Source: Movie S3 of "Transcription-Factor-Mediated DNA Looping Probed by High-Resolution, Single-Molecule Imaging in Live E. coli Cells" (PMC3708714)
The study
The authors mark two sites on the E. coli chromosome with differently coloured fluorescent DNA-binding proteins and measure the distance between them in live cells, to study DNA looping by the phage lambda repressor CI.

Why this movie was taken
It is an example from the control strain λΔOL, built to be unable to form the CI loop: the operator OL is deleted, and the two marked sites are about 2.3 kb apart. TetR-EYFP binds tetO sites at one end and LacI-mCherry binds lacO sites at the other. Expression is kept very low, so not every site is expected to carry both labels. Top left: EYFP alone. Top right: mCherry alone. Bottom, at twice the size: overlay of EYFP (green) and mCherry (magenta), filtered and background-subtracted, on inverted brightfield showing the cells. Cells are on an agarose pad at about 25°C. Thirteen frames, 100 ms each, play in real time (10 per second), and the sequence repeats 5 times. Scale bar 2 µm in the overlay (4 µm in the small images).

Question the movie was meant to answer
Where do the green and magenta spots lie relative to each other in these cells, and does this change over about a second?

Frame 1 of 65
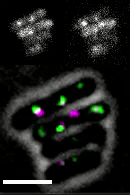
The system is a small clump of four *E. coli* cells, each carrying a short stretch of lambda-derived DNA in its nucleoid. In a normal lysogen, CI dimers bind operators OL and OR, about 2.3 kb apart, and an octamer joining them loops out the DNA between, strengthening repression of the lytic genes and helping CI tune its own synthesis. Here OL is deleted, so CI has no partner site to bridge. TetR-EYFP at tetO and LacI-mCherry at lacO therefore report how far apart thermal motion and supercoiling leave the two ends of an unlooped segment. Stretched out, 2.3 kb would span almost 0.8 µm, but it averages about 0.2 µm in solution and less inside a living bacterium (PMC3708705).

At this moment some loci appear extended: in the uppermost cell and in its neighbour, paired TetR and LacI spots sit side by side, their centres roughly 0.15-0.2 µm apart. Others look closer: the uppermost cell's mid-cell TetR overlaps a weaker LacI spot, and faint TetR and LacI coincide near one end of the lowest cell. A larger overlap at the neighbour's pole could be another locus or a crowd of unbound molecules. Several spots in one cell probably reflect replicated chromosome copies. Lone TetR or LacI spots fit the sparse expression, leaving some sites unlabelled, and the diffuse signal within cells is probably unbound protein plus autofluorescence.

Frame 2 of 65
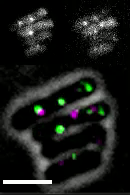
The firmly bound reporters stay put over these 100 ms, showing which spots are likely to be true DNA loci. In the uppermost cell, TetR and LacI remain side by side, still about 0.15-0.2 µm apart and in much the same orientation, so this unlooped segment stays open while its ends jiggle only slightly. The TetR spot near the middle of that cell still overlaps weak LacI, and the neighbour's bright TetR and separate LacI spots also persist. A freely diffusing protein would probably smear across much of a cell during one exposure, so staying compact suggests operator binding.

The faint LacI beside the neighbour's TetR spot now lies over it rather than beside it, closing a gap of about 0.15 µm to under 0.1 µm, though that LacI is weak enough for noise to shift it. Other signals are unstable: a weak TetR spot near that cell's end has vanished, and TetR signal has brightened at the uppermost cell's pole. Blinking, bleaching, briefly slowed unbound protein or photon noise could each explain this. The neighbour's polar "overlapping pair" has broken into separate weaker spots, so my earlier hint that it might be one locus is doubtful.

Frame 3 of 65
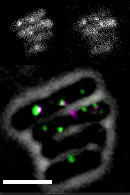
The two ends of the unlooped segment are shifting relative to each other, as expected of a flexible DNA with nothing clamping it. In the uppermost cell's main pair, LacI has swung from diagonally beside TetR to lie more nearly along the cell's long axis, and the two spots overlap more, with centres roughly 0.1 µm apart. Thermal motion of the chromosome could easily do this in 100 ms, though few photons per spot leave some of the shift uncertain.

The mid-cell pair stays close, with LacI now about 0.1 µm to one side of TetR. Both labels have been present there in every exposure so far, which suggests a second copy of the locus, probably replicated. Closeness alone does not show a loop here.

The neighbour's bright TetR spot stays in place but dims, fitting blinking or partial bleaching of a bound reporter, and the LacI over it has faded. The uppermost cell's polar TetR patch is mostly gone, so it was probably not a stably bound locus. TetR brightens in the lowest cell, but needs to persist before it counts as one.

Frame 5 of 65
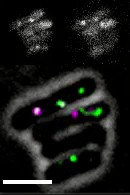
The unlooped segment has now come close to its shortest apparent separation. In the uppermost cell's main pair, LacI passes across TetR and the two almost coincide, after about 0.1 µm two frames ago. CI cannot bridge this DNA, so thermal bending of the segment, or its turning end-on to the view, probably explains the overlap. TetR has dimmed, which makes its position less certain. A single overlap therefore cannot diagnose a loop; the distribution of distances is needed.

The mid-cell TetR dims in the intervening frame and returns at nearly the same place, again partly overlapping LacI, which never fully leaves. This supports a real locus whose TetR signal dipped through blinking or fell below the background cutoff. The TetR spot toward that cell's far end drops out and returns with it, within 0.1 µm of its last position, so it too is probably bound and distinct from the polar patch that vanished earlier.

The neighbour's LacI spot persists, but its TetR forms a changing, elongated patch near the pole, perhaps several or moving molecules. Its two other TetR spots have dropped out of sight. The lowest cell's TetR spot has persisted, so it is probably operator-bound.

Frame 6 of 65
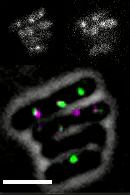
The overlap in the uppermost cell's main pair lasted no longer than 100 ms or so. TetR and LacI are again side by side, about 0.15 µm apart, with TetR now nearer the cell pole. This is what a freely flexing DNA segment should do, and it supports reading the earlier overlap as a passing encounter or an end-on view.

In the mid-cell pair, the overlapping LacI signal has moved from one side of TetR to the other. That too fits a segment reorienting within one frame, although this LacI is so weak that photon noise could account for much of the shift.

In the neighbour, the elongated polar TetR patch has collapsed to faint remnants, and TetR signal in that half of the cell falls by about 40% while LacI there holds steady, so focus is not the cause. The other half gains only about a tenth, too little to have received the missing molecules. Several TetR molecules entering dark states or bleaching together would fit better than relocation. The neighbour's LacI spot persists. The lone TetR spots in the uppermost and lowest cells also hold their places, strengthening the case that they are operator-bound.

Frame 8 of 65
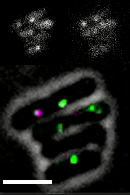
The uppermost cell's unlooped segment keeps flexing, but over a narrower range. After the wider gap, TetR and LacI draw to about 0.1 µm apart and hold that spacing for both exposures, with TetR still on the side nearer the pole. The ends seem to sample a continuum of distances rather than switching between two states, although a shift of 0.05 µm is close to what photon noise could produce. In the mid-cell pair, weak LacI stays within roughly 0.1-0.15 µm of TetR and partly overlaps it, another close spacing without a CI bridge.

The TetR spot nearer that cell's far end disappears and stays dark for both exposures, while the neighbour's LacI spot fades in place over 200 ms. Bleaching, blinking or unbinding could explain either loss.

TetR signal returns to the neighbour's polar half in a changed, irregular shape, recovering most of what was lost. Bleaching therefore cannot explain that whole loss; several blinking or locally mobile molecules are more plausible. The lowest cell's TetR spot stays fixed.

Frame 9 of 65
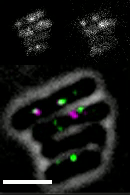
The neighbour's LacI returns strongly where it had faded, so its reporter probably blinked or was otherwise briefly dim and recovered. This argues against bleaching as a full explanation of the loss, although replacement by another LacI molecule at the same lacO site remains possible.

TetR in that cell changes too: the irregular polar patch gives way to a compact spot beside LacI, about 0.35 µm away. If the two mark one DNA segment, its ends are wide apart, which 2.3 kb of unlooped DNA permits. However, TetR lies nearly 0.5 µm from the patch's former peak, so it may be a different molecule lighting up, or a mobile one caught briefly. The pairing needs to persist.

In the uppermost cell, the main pair again holds about 0.1 µm. The mid-cell LacI shifts toward TetR's poleward side, overlapping it, a change within photon noise. The lowest cell's TetR spot remains fixed, consistent with stable operator binding.

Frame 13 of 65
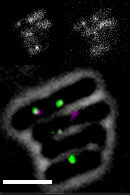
The uppermost cell's main segment opens to its widest separation so far, then closes again. From just over 0.1 µm, TetR and LacI part to about 0.25 µm within one exposure, with almost no overlap, then return through about 0.17 to roughly 0.1 µm over the next 200 ms. The narrower range I noted earlier was therefore only a lull. An unclamped DNA tether should wander this way, though dim LacI makes the peak distance uncertain. TetR stays on the poleward side. The mid-cell pair's LacI almost disappears, then returns overlapping TetR on its other side, probably intermittent detection of a weak label.

In the neighbour, the TetR near LacI spreads out about 0.3 µm poleward, TetR then appears another 0.4 µm toward the pole, and finally it fades. The proposed 0.35 µm pairing fails its test; mobile TetR, as one molecule or several, is likelier. LacI holds its place but dims. In that cell's other half, TetR brightens at the site of the opening bright spot with LacI over it, probably the same two-label locus seen again.

The lowest cell's bright TetR remains bound. A fainter TetR near that cell's end, with weak LacI beside it in two exposures, recurs within about 0.2 µm of the weak opening pair there before dropping out again, so it is probably another sparsely labelled locus.

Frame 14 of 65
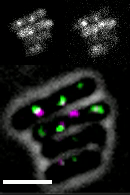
The cells did not make this sudden change: the 13-exposure recording has ended and restarted, so the reappearing spots are the opening state again, not new binding or recovery.

The restart does let us compare the start of the 1.2 s record with its end. The uppermost cell's main locus and the neighbour's LacI spot lie within about 0.1 µm of where they began, so chromosomal sites wander little over a second while the segment's ends vary in spacing. The main pair begins about 0.15-0.2 µm apart and ends near 0.13 µm, with no lasting closure.

Total signal from both reporters falls by 40-50% over the record, probably because molecules bleach. The neighbour's strong TetR beside LacI ends as a weak overlapping signal about 0.15 µm away, and may be the same locus, dimmed. The lowest cell's TetR instead starts faint and ends bright, so bleaching alone cannot explain it; blinking or a newly bound molecule might.

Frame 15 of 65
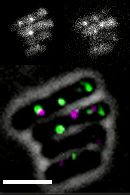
This is the recording's second exposure replayed, so it cannot count as fresh evidence that the DNA repeats a movement. The uppermost cell's unlooped segment again keeps TetR and LacI about 0.15-0.2 µm apart in nearly the same orientation, so its ends changed little over these 100 ms. The mid-cell TetR overlaps LacI in both of these exposures, so this locus probably carried both labels from the start, with its ends close together despite lacking OL.

The neighbour's TetR becomes round and stands out more strongly against the diffuse signal, while the faint LacI beside it shifts to lie over it. TetR at this site has gained brightness as the cell's diffuse signal fell, so at least one more molecule may have bound or left a dark state. That cell's polar overlap breaks into weak, separated signals within one exposure, still poor evidence for one DNA segment.

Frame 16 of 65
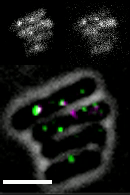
This is the third exposure replayed, but comparing two loci in one cell adds a useful check: their unlooped segments change independently. In the uppermost cell's main pair, LacI swings toward the cell's long axis and overlaps TetR more, the spacing falling from about 0.16 to 0.1 µm. In the mid-cell pair the reverse happens, with LacI going from nearly beneath TetR to about 0.1 µm beside it. Stage drift or a fixed misalignment between colours would displace both pairs alike, so local DNA flexing plus photon noise is likelier, with the weak mid-cell LacI the less certain.

The lowest cell's TetR brightens by about a third, roughly 0.15 µm from its fainter predecessor. That rise fits a molecule binding or leaving a dark state, perhaps not the same one. The neighbour's TetR dims in place, so it probably stays bound, while the uppermost cell's polar TetR patch is lost, as mobile protein would be.

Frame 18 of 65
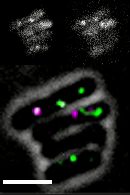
The main segment's ends come together over two exposures in this replay of exposures four and five. In the uppermost cell, TetR and LacI go from about 0.1 µm apart to roughly 0.06 µm, then nearly coincide. That approach fits a flexible tether with no CI bridge, though each step is close to localization error and TetR fades as the ends meet.

That cell's mid-cell and far-end TetR spots drop out together for one exposure and return together nearly in place. Two molecules blinking in step is possible, but weak signal falling below the background cutoff is likelier; a focus shift fits poorly, since the lowest cell's TetR grows brighter. Weak LacI signal lingers near the mid-cell site throughout.

In the neighbour, two TetR spots fade within one exposure, the stronger to a trace, and do not recover in the next, while polar TetR builds over both. Unbinding and relocation could link these changes, but bleaching plus separate mobile molecules fit equally well. Its LacI stays put, probably operator-bound.

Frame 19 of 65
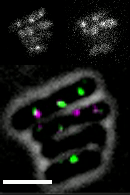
The main segment's two ends both move as it reopens in this replay of exposure six. In the uppermost cell, TetR shifts about 0.1 µm toward the pole while LacI moves a similar distance away from it, turning near-coincidence into a gap of about 0.15 µm. The lowest cell's bound TetR moves only about 0.05 µm, a rough yardstick for locus jitter plus localization error. The reopening exceeds that and is not a shared drift, so an unclamped tether flexing or turning in the viewing plane is the likely cause. The mid-cell LacI crosses TetR by even more, but is too weak to trust as far.

In the neighbour, most of the polar TetR patch disappears while weak, partly overlapping TetR and LacI spots emerge in the other half. The stronger of these lies at the earlier bright TetR site and the other nearer the cell end. Because both labels appear and the diffuse signal there hardly rises, dim bound reporters at one or two loci fit better than TetR arriving from the pole. That cell's LacI spot persists near its earlier position, as operator-bound protein should.

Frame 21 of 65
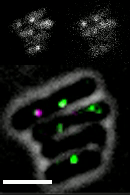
The main segment draws its ends together again, in this replay of exposures seven and eight, mostly because TetR drifts back toward LacI. In the uppermost cell the gap narrows from about 0.15 to 0.1 µm and stays there for both exposures, a modest change close to localization error that an unlooped tether needs no CI to make.

That cell's far-end TetR is lost in one step while the mid-cell TetR stays bright. This differs from their earlier joint disappearance, so a background cutoff is less likely here; bleaching, blinking or unbinding of that one reporter fits better. The neighbour's LacI instead fades in stages, perhaps because the lacO site carries several reporters or one shifts out of focus.

In that cell, polar TetR returns in a changing shape, probably mobile protein. In its other half, TetR flickers around the earlier bright site, shifting by about 0.2 µm between exposures and ending stretched rather than compact, with only faint LacI over it. That could be a dim bound reporter plus noise, but is weaker evidence than a fixed compact spot.

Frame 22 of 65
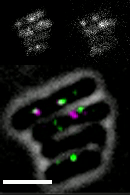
The neighbour's LacI recovers within one exposure in this replay of exposure nine, so the staged fade I noted was not simply reporters bleaching one by one. LacI reappears within about 0.1 µm of its faint remnant while LacI in the main pair changes little, arguing against a whole-field focus change. Blinking, a locus moving locally in depth or a newly bound LacI remain possible. The signal is broad and irregular, perhaps from more than one molecule.

That cell's polar TetR patch gives way to a compact spot roughly 0.35 µm from LacI, which may be mobile protein rather than the locus's other end. In its other half, stretched TetR splits into two weak spots 0.3 µm apart, weakening my case for one dim bound reporter.

The main pair keeps its 0.1 µm spacing. TetR there, at mid-cell and in the lowest cell all shift slightly the same way, probably drift, which leaves the spacing between a pair's ends unaffected.

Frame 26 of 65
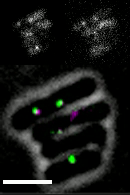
The main segment's ends part abruptly and come back more gradually, in this replay of exposures ten to thirteen. In the uppermost cell the gap goes from roughly 0.1 to 0.25 µm within one exposure, then to 0.17 and back to about 0.1 µm. TetR and LacI each move about 0.08 µm in opposite directions to open it and both move back, as the two free ends of an unclamped tether might, though LacI dims at the widest point.

In the neighbour, TetR signal lies about 0.3, then a further 0.4 µm nearer the pole in successive exposures, then fades. One molecule sliding on and hopping between nonspecific DNA could do this, as could separate molecules, so a fixed locus beside LacI is less likely.

In that cell's other half, TetR brightens and then weakens close to one site, and LacI overlaps it twice, supporting a dim two-label locus, possibly in the adjoining cell. The lowest cell's fainter TetR near the cell's end brightens and lasts three exposures, with weak LacI nearby in two of them, before disappearing, so it was probably bound.

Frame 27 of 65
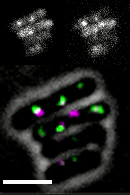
The cells did nothing new here: this is the recording restarting, so spots that seem to brighten or reappear are the opening state, not binding or recovery. What the restart offers is a second comparison of states 1.2 s apart. The two best-marked unlooped loci, both in the uppermost cell, show both reporters at the start and end of that span, and neither shows a lasting closure. The main pair starts at 0.15-0.2 µm and ends near 0.13 µm, while the mid-cell pair overlaps partly at both times. The mid-cell TetR itself ends nearly 0.2 µm from where it began, so my 0.1 µm limit on locus wandering does not cover every site, although its irregular opening shape blurs its centre.

In the neighbour, the strong opening TetR lies inside that cell, about 0.15 µm from the weak two-label signal at the end. This favours one dimming locus there over my suggestion of the adjoining cell. Bleaching or loss of some TetR probably explains the dimming.

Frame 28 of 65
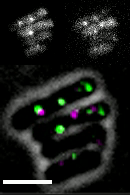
The neighbour's two-label locus appears to draw its ends together in this replay of exposure two, a close approach its unlooped DNA can make without CI. Weak LacI signal goes from beside TetR to overlapping it, so the gap may fall from about 0.15 µm to under 0.1 µm. LacI's faintness makes that distance uncertain. The uppermost cell's main pair meanwhile stays at 0.15-0.2 µm, so the two loci do not change together.

That neighbour's polar TetR resolves into two signals flanking weak LacI, so the opening overlap was probably two blurred TetR sources around LacI rather than one closed segment.

At the uppermost cell's far end, TetR fades to a remnant while TetR brightens over 0.3 µm poleward. If one molecule moved, it went several times farther than the stable loci do in 100 ms, fitting protein off its operator; two separate molecules could also explain it.

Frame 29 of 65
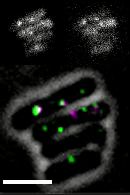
The main locus in the uppermost cell shifts as a unit while its unlooped segment turns, in this replay of exposure three. TetR and LacI each move about 0.1 µm, both toward the nearer pole, as their gap narrows from about 0.16 to 0.1 µm. The mid-cell TetR moves only about half as far, and not poleward, so local chromosome motion is likelier than drift.

At that cell's far end, the poleward TetR patch disappears while the remnant persists, slightly brighter and little more than 0.1 µm away. This favours two separate molecules, one probably operator-bound and one mobile, over my suggestion that one molecule had moved, though a return trip is possible.

The neighbour's strong TetR dims in place without disappearing, perhaps because one of several bound molecules bleached or left. A weak TetR signal appears about 0.6 µm away, but nothing links it to that loss. The weak LacI overlap has faded, leaving that locus's apparent closure unconfirmed.

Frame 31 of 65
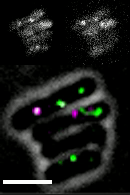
The main segment closes mostly from its LacI end in this replay of exposures four and five. In the uppermost cell, LacI moves nearly 0.1 µm poleward onto TetR, which shifts at most half as far and dims, taking the gap from 0.1 µm to near-coincidence. Flexing of an unclamped tether explains this without CI, although faint TetR makes the final distance uncertain.

The mid-cell TetR drops out and returns elongated, with LacI overlapping only one end. One locus moving during the exposure or two nearby TetR molecules, perhaps on sister copies, could cause that shape.

In the neighbour, TetR builds at the pole and then stretches toward LacI, its inner end near an earlier TetR spot. A bound reporter may therefore lie within this mostly unstable patch. Farther along that cell, the stronger of two lost TetR spots leaves a barely visible trace near its site, fitting a dimmed locus.

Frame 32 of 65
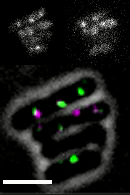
The main segment reopens in this replay of exposure six because its two ends move apart, as an unclamped tether allows. In the uppermost cell, TetR and LacI each shift about 0.1 µm in opposing directions, restoring a gap of about 0.15 µm, while the bound TetR at that cell's far end and in the lowest cell move only about 0.05 µm.

The mid-cell TetR loses its elongated arm and becomes compact, while weak LacI now overlaps the opposite end. One locus turning would do this, but so would a second TetR molecule going dark, so sister copies remain unproven.

In the neighbour, the inner end of the polar TetR patch disappears with most of the rest, weakening my suggestion of a bound reporter there. Its LacI holds within 0.1 µm. In the other half, the trace I took for a dimmed locus brightens almost in place, with faint LacI at its edge. That supports operator-bound protein, and the diffuse signal around it rises too little, by about a tenth or less, to explain the recovery.

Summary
In lambda lysogens, CI bound at OL and OR can bridge them and loop the 2.3 kb between. These *E. coli* cells lack OL, so TetR and LacI report the ends of a segment that only coiling, supercoiling and thermal motion hold close. The 65 frames contain one 1.2 s record shown five times.

The uppermost cell's main locus kept both reporters throughout. Its ends began 0.15-0.2 µm apart, nearly coincided at 0.4 s, reopened to about 0.15 µm at 0.5 s and stayed near 0.1 µm at 0.6-0.8 s. They parted to about 0.25 µm within one exposure at 1.0 s, both ends moving, and finished near 0.13 µm. A flexible, unclamped tether explains this, although photon noise contributes to the smaller changes.

The mid-cell pair mostly overlapped, with weak LacI. Weaker two-label sites also recurred in the neighbour's other half and near one end of the lowest cell. The neighbour's LacI dimmed at 0.6-0.7 s and recovered in place, whereas its polar TetR kept changing, losing about 40% of that half's signal at 0.5 s and then regaining most of it, probably through blinking or mobile protein. The lowest cell's bright TetR rose in steps up to 0.3 s and persisted.

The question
The movie answers this partly. TetR and LacI usually lie side by side or partly overlapping at the uppermost cell's main locus, typically 0.1-0.2 µm apart (mean about 0.11 µm; frames 1, 8, 16 and 26). The spacing changes within 100-200 ms, reaching near-coincidence in frame 5 and its widest in frame 11, with no lasting closure. Many other spots lack a convincing partner, as sparse labelling predicts.

The evidence is essentially one good locus and a few weaker ones, seen in projection with few photons. Replays add no new data. In another recording of the same strain (Movie S2), one pair stays within 0.08 µm for all ten exposures, and a wild-type pair (Movie S4) is often just as close. Unlooped ends can therefore be nearly coincident or well apart, and only a distribution over many cells could show how CI changes the spacing.

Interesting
1. The main locus keeps TetR on its poleward side in nearly all exposures, with a mean offset of about 0.1 µm, even as the spacing changes. The surrounding nucleoid may restrain rotation of the segment. Colour misregistration is an unlikely cause: the overlay's alignment agrees with the cells' diffuse outlines to about 0.05 µm, and the weaker pairs show no consistent offset that way. Confidence is moderate for the offset and low for the cause. Two-colour beads, longer tracks and a strain with the arrays swapped would test it.

2. Three TetR sites lie roughly 1 µm apart along the uppermost cell (clear in frames 16 and 32), and the first two carry LacI. They may be replicated copies spread along the nucleoid. Confidence is moderate for separate bound sites and lower for replication, since the far-end site blinks out. A nucleoid stain, a second nearby chromosomal marker and replication-arrested cells would test it.

3. The lowest cell's TetR nearly doubles between 0.1 and 0.3 s and then stays bright, while total TetR signal in the field halves over the record. A molecule may have bound tetO or left a dark state. The rise is clear, but its cause is not. Longer recordings, with and without anhydrotetracycline to release TetR, and fixed cells to measure EYFP blinking, would separate these explanations.

